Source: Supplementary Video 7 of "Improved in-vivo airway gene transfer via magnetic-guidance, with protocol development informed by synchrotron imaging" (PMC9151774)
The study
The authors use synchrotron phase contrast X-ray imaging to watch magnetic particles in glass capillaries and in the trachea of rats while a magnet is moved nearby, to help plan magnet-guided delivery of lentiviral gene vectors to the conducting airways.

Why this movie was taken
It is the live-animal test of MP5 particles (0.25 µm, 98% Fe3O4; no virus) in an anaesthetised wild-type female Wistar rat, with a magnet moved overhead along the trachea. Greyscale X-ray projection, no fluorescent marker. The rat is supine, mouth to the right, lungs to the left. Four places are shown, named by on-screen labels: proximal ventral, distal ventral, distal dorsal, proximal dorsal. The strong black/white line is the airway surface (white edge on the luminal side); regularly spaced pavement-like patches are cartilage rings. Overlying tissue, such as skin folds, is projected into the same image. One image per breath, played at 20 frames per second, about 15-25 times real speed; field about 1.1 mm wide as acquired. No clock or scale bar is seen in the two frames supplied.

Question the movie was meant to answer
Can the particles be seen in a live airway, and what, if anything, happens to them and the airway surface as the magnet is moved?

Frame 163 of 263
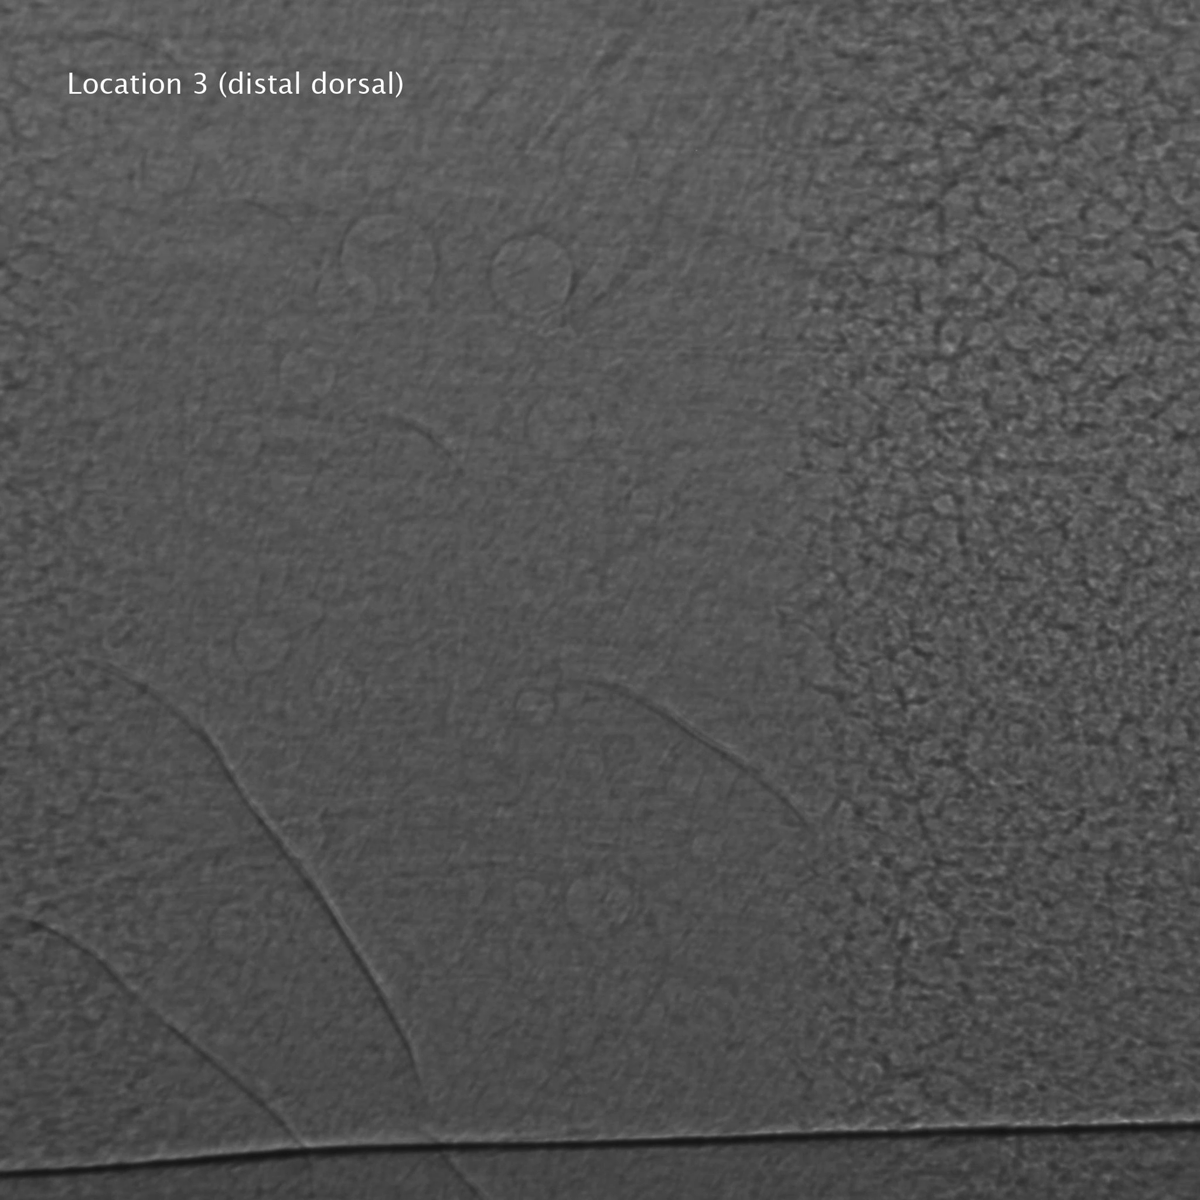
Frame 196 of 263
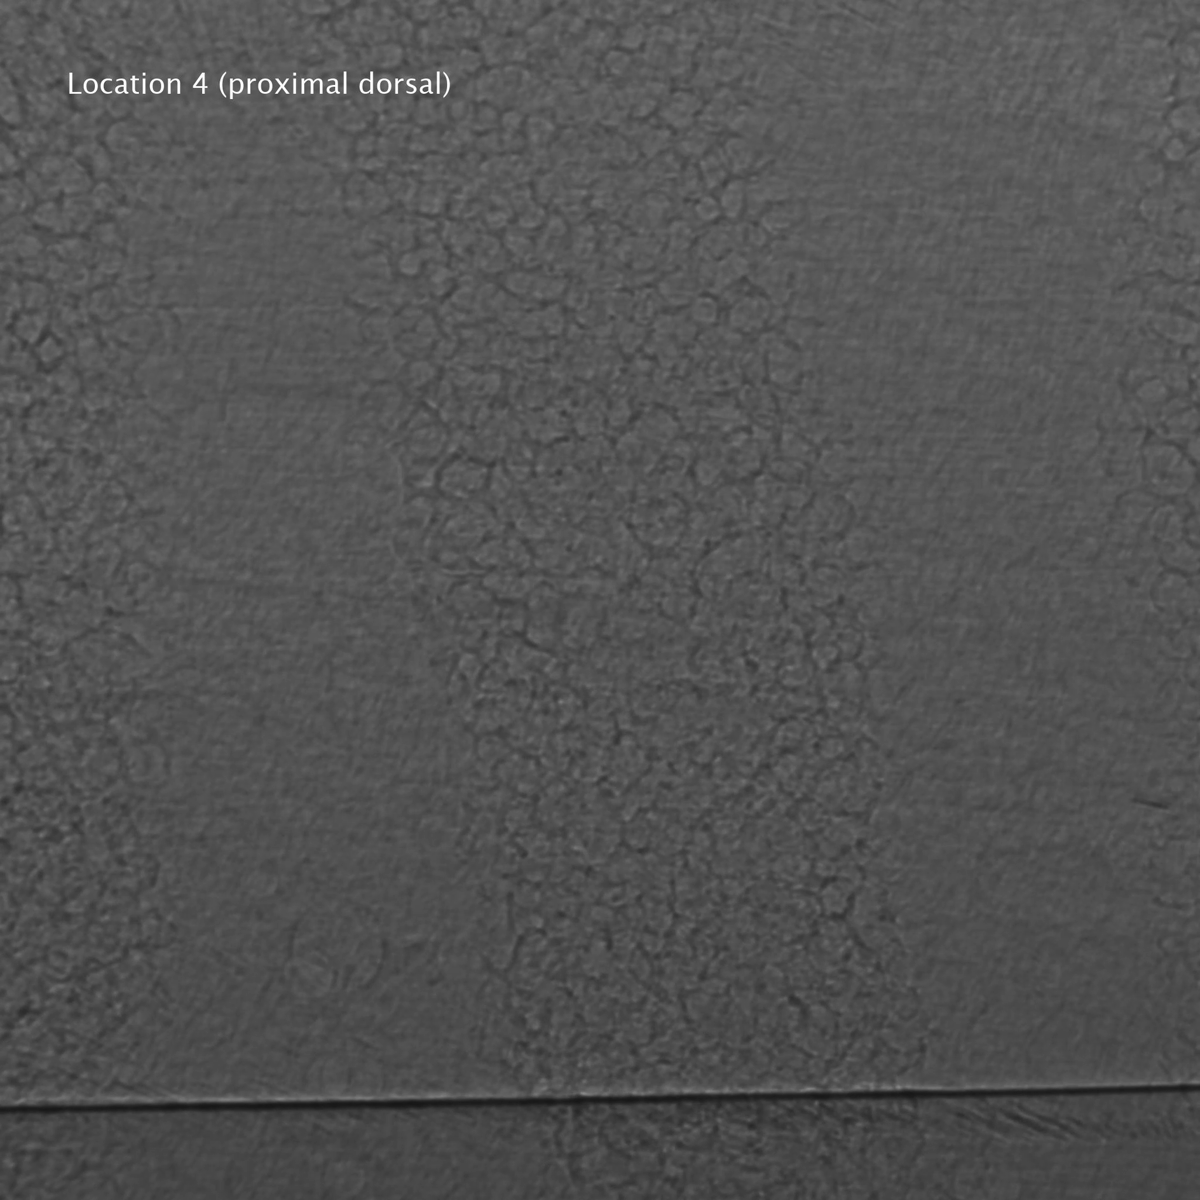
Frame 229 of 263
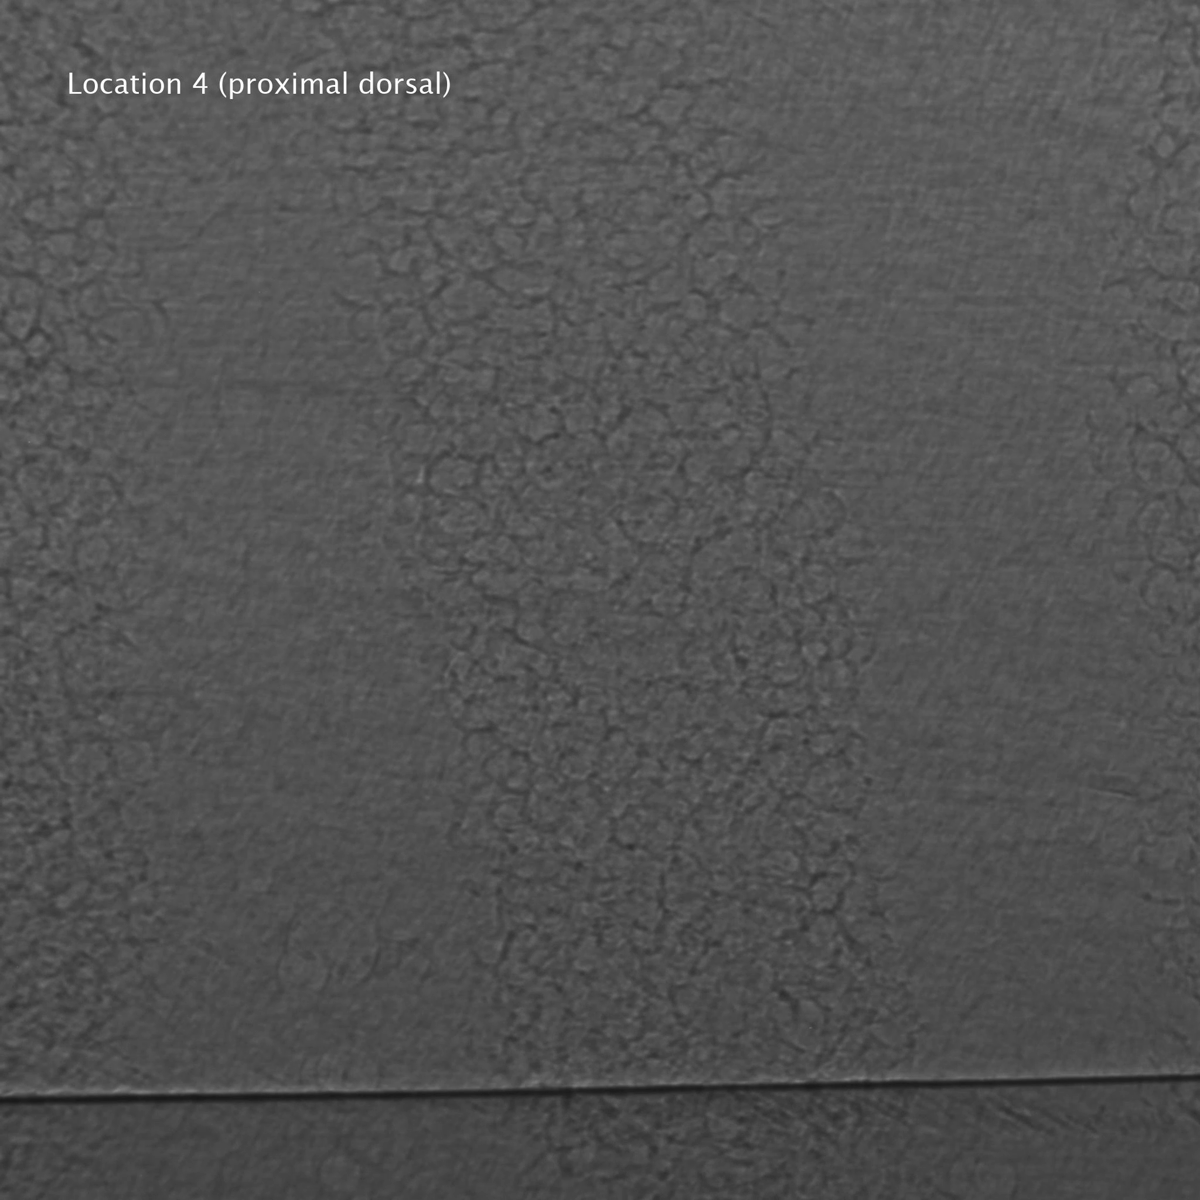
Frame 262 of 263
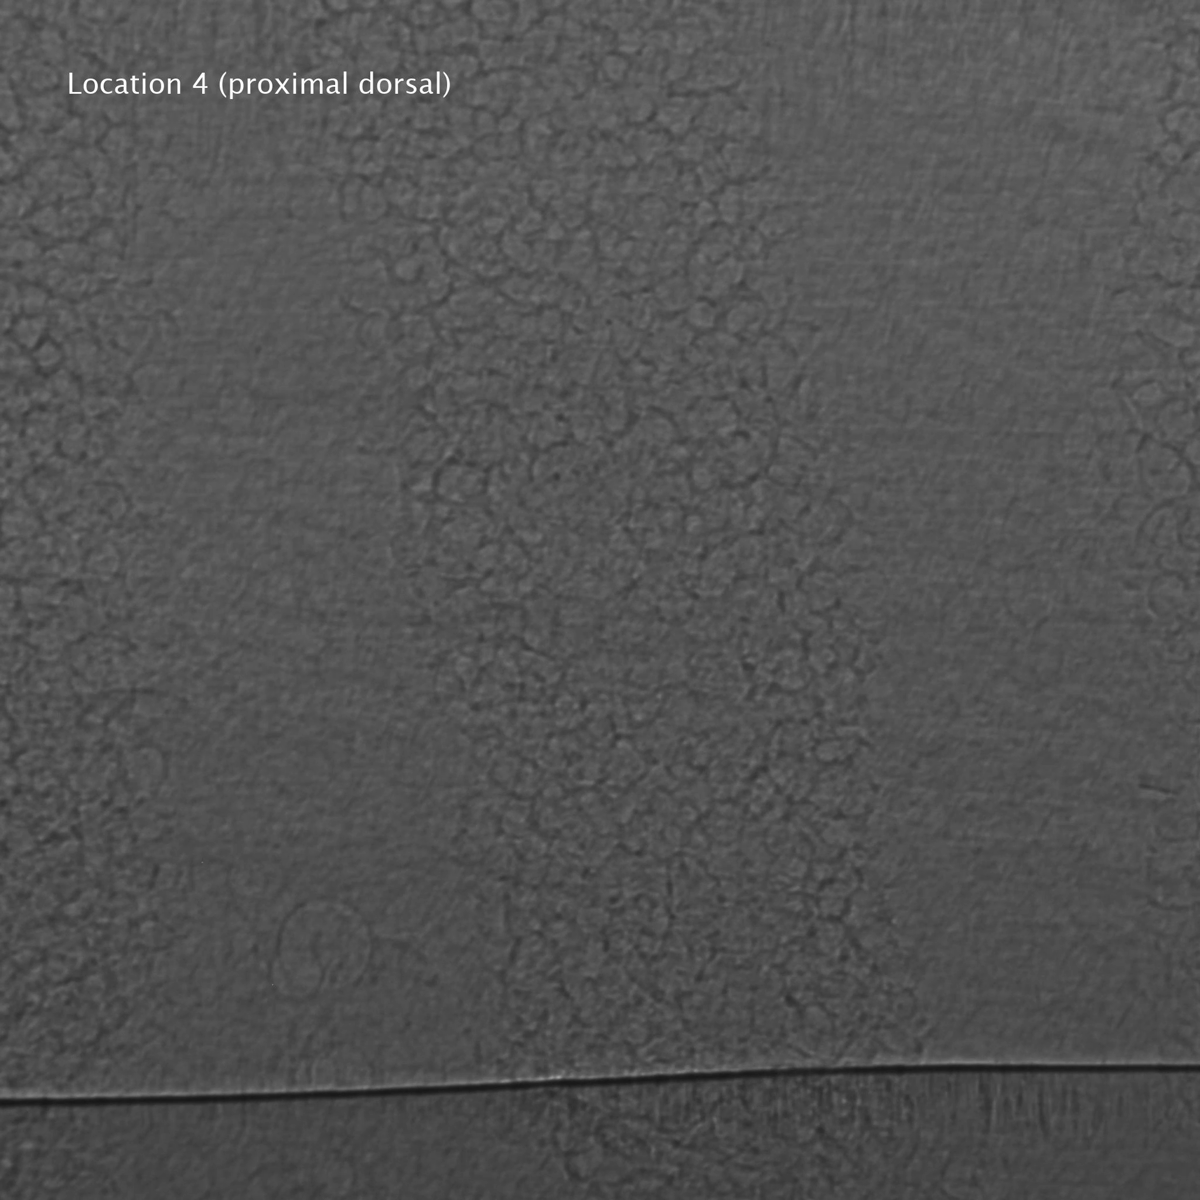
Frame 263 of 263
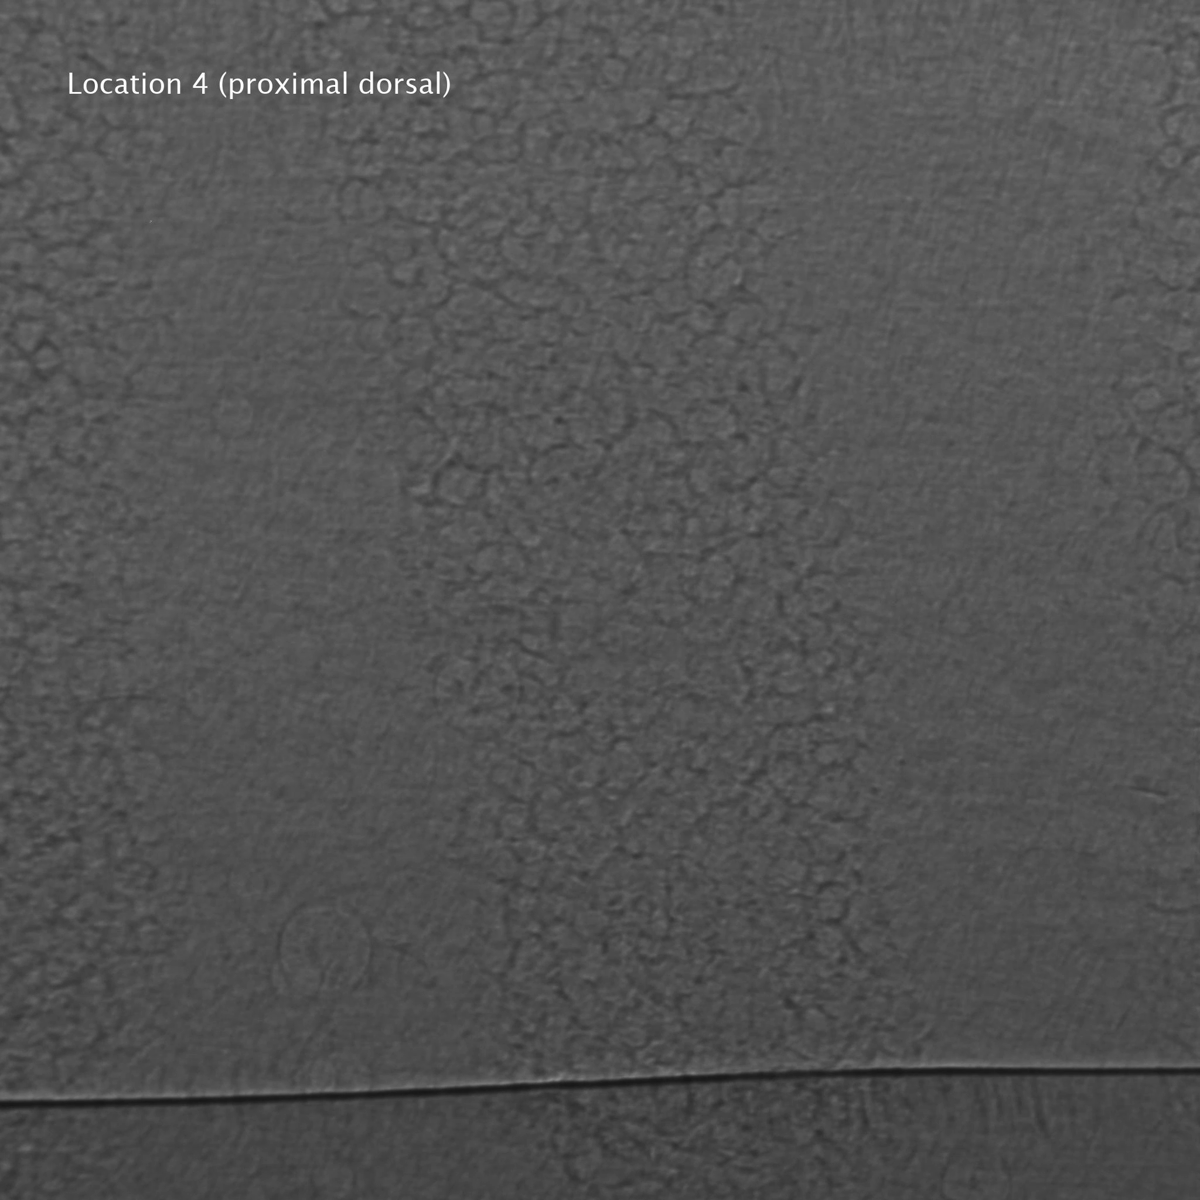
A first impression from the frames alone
The airway surface rises whenever the particle strings beneath it stand upright and drops when they topple either way. Seen: the strings are upright at about frames 206-218, 235-240 and 262-263. The surface above them lifts about 10-20 µm each time and flattens when they lie lungward (225-229) or mouthward (247-253). Cartilage and the round outline behind the layer move much less. Inference: upright strings deform the liquid surface against surface tension, so its height follows string angle and not the direction of lean. The stretch with few visible strings lifts less, which favours a local cause. It is unusual to see a magnetic reshaping of the airway liquid in a breathing animal. It could thin or thicken the barrier a gene vector has to cross. Alternatives are the magnet pulling on the whole particle-laden layer, or oesophageal or trachealis movement that happens to match.

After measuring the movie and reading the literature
Upright magnetic strings lift the airway's liquid surface
At one place in one live rat's windpipe, the wet lining over iron-particle strings rose by roughly 10 to 20 micrometres in all three spells when the strings stood upright and sank when they leaned, which the authors had already reported in words without measuring it.

Two tests of cause could not be run: the movie has no record of magnet position, and there is no particle-free rat under the moving magnet. What follows concerns one site in one rat.

The liquid lining does rise when the strings of magnetic particles stand up beneath it. I traced the air-liquid line breath by breath, removed cartilage motion, and measured string tilt separately. The surface over the mouthward half was raised in 3 of 3 upright spells and low in 3 of 3 leaning spells, two lungward and one mouthward. In seven upright-minus-leaning pairs the net rise was 13-22 px (12-20 µm), while the outline directly behind stayed within 2 px of cartilage in all seven. Tilt size predicts the bulge (rank correlation -0.94), tilt direction does not (0.03). The best lag is zero and none of 67 circular shifts did as well, though one came to -0.86, as expected with only three cycles.

Several measurements go against a simple rule that height depends on angle alone. At about 48 degrees the lift is 0-3 px lungward but 6-8 px mouthward. Lift per unit cosine differs between passes. The lungward end of the line rises a little too. In Video 8, from a dead rat, the surface bend disappears at a mouthward lean and with sideways magnet motion, but hardly falls at a lungward lean. Video 9 shows no change. The other three locations show little change, but their strings near the line were not comparably measured, so they are weak controls.

The most likely account is that the magnet, acting through particles, deepens the liquid layer where it is closest. That is inference. String tips propping up the surface, and a magnetic pull on the whole particle-laden layer, remain about equally likely, because strings stand upright as the magnet passes overhead. The dead rat argues against breathing or muscle tone as the whole explanation, but not against passive tissue pull.

A possible growth of the lift over passes appears in the slopes of three measures, but one measure's peaks do not grow steadily (6.1, 5.8, 6.6 px), so I give it little weight.

None of this is a new phenomenon. The source paper's Results say the strings appeared to alter the depth of the surface fluid, expanding it as the magnet moved overhead and the strings became vertical, citing the lower right of this same movie; the legend agrees. Figures 2, 3, 7, 8 and 10 do not show or plot it. Magnetic reshaping of ferrofluid films is also known. Only the measurement is added here.

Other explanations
1. Magnetic force on the whole layer, upright strings only marking magnet proximity, about 40%. For: both follow the magnet; transverse magnet motion also flattens the Video 8 bend. Against: nothing decisive.
2. Wall movement (trachealis, oesophagus, breathing, magnet pulling tissue), about 12%. For: the lungward line end rises 5-9 px too; the soft wall just beneath the surface has no trackable mark; lungward cartilage differs by up to 4 px. Against: the outline behind and mid-field cartilage move within 2 px of each other in 7 of 7 pairs; a similar bend changes in a dead rat, which excludes breathing there but not passive pull.
3. Image artefact (strings shifting the apparent edge in projection), about 5%. For: strings abut the line. Against: net 13-22 px, smooth over half the field, and visible by eye.

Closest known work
PMC9151774, opened: same movie, same finding in words, including magnet overhead and vertical strings. Left as new: only the measurement (size, tilt relation, tissue control). PMC5356190 (magnetowetting of ferrofluid thin films), opened at passages: a magnet moves and reshapes a thin ferrofluid film; same physics class, but on silicon, without visible standing chains or tissue. Seen as abstracts only: PMC6959396 (ferrofluid film theory), PMC10249407 (shaping at an air-ferrofluid interface); PMC3559635 (airway liquid depth by X-ray, no magnets) and PMC5126789 (lentiviral magnetofection, no surface shape).

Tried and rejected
Structure-tensor string angle was dominated by the airway line; replaced by a shear-and-project measure. First tracking of the round outline failed (r about 0.1); redone with bounded search. First Video 8 trace failed from stage drift and gave no tilt relation (0.14 and 0.31); replaced, whose trace before frame 36 is also wrong. One script returned nothing. Loc1 range in a check includes scene-change frames, so a check is used. Tilts at loc1-3 come from noisy side-wall strings, so those sites are weak negative controls. The claim that pass-by-pass growth is established was dropped after a check.

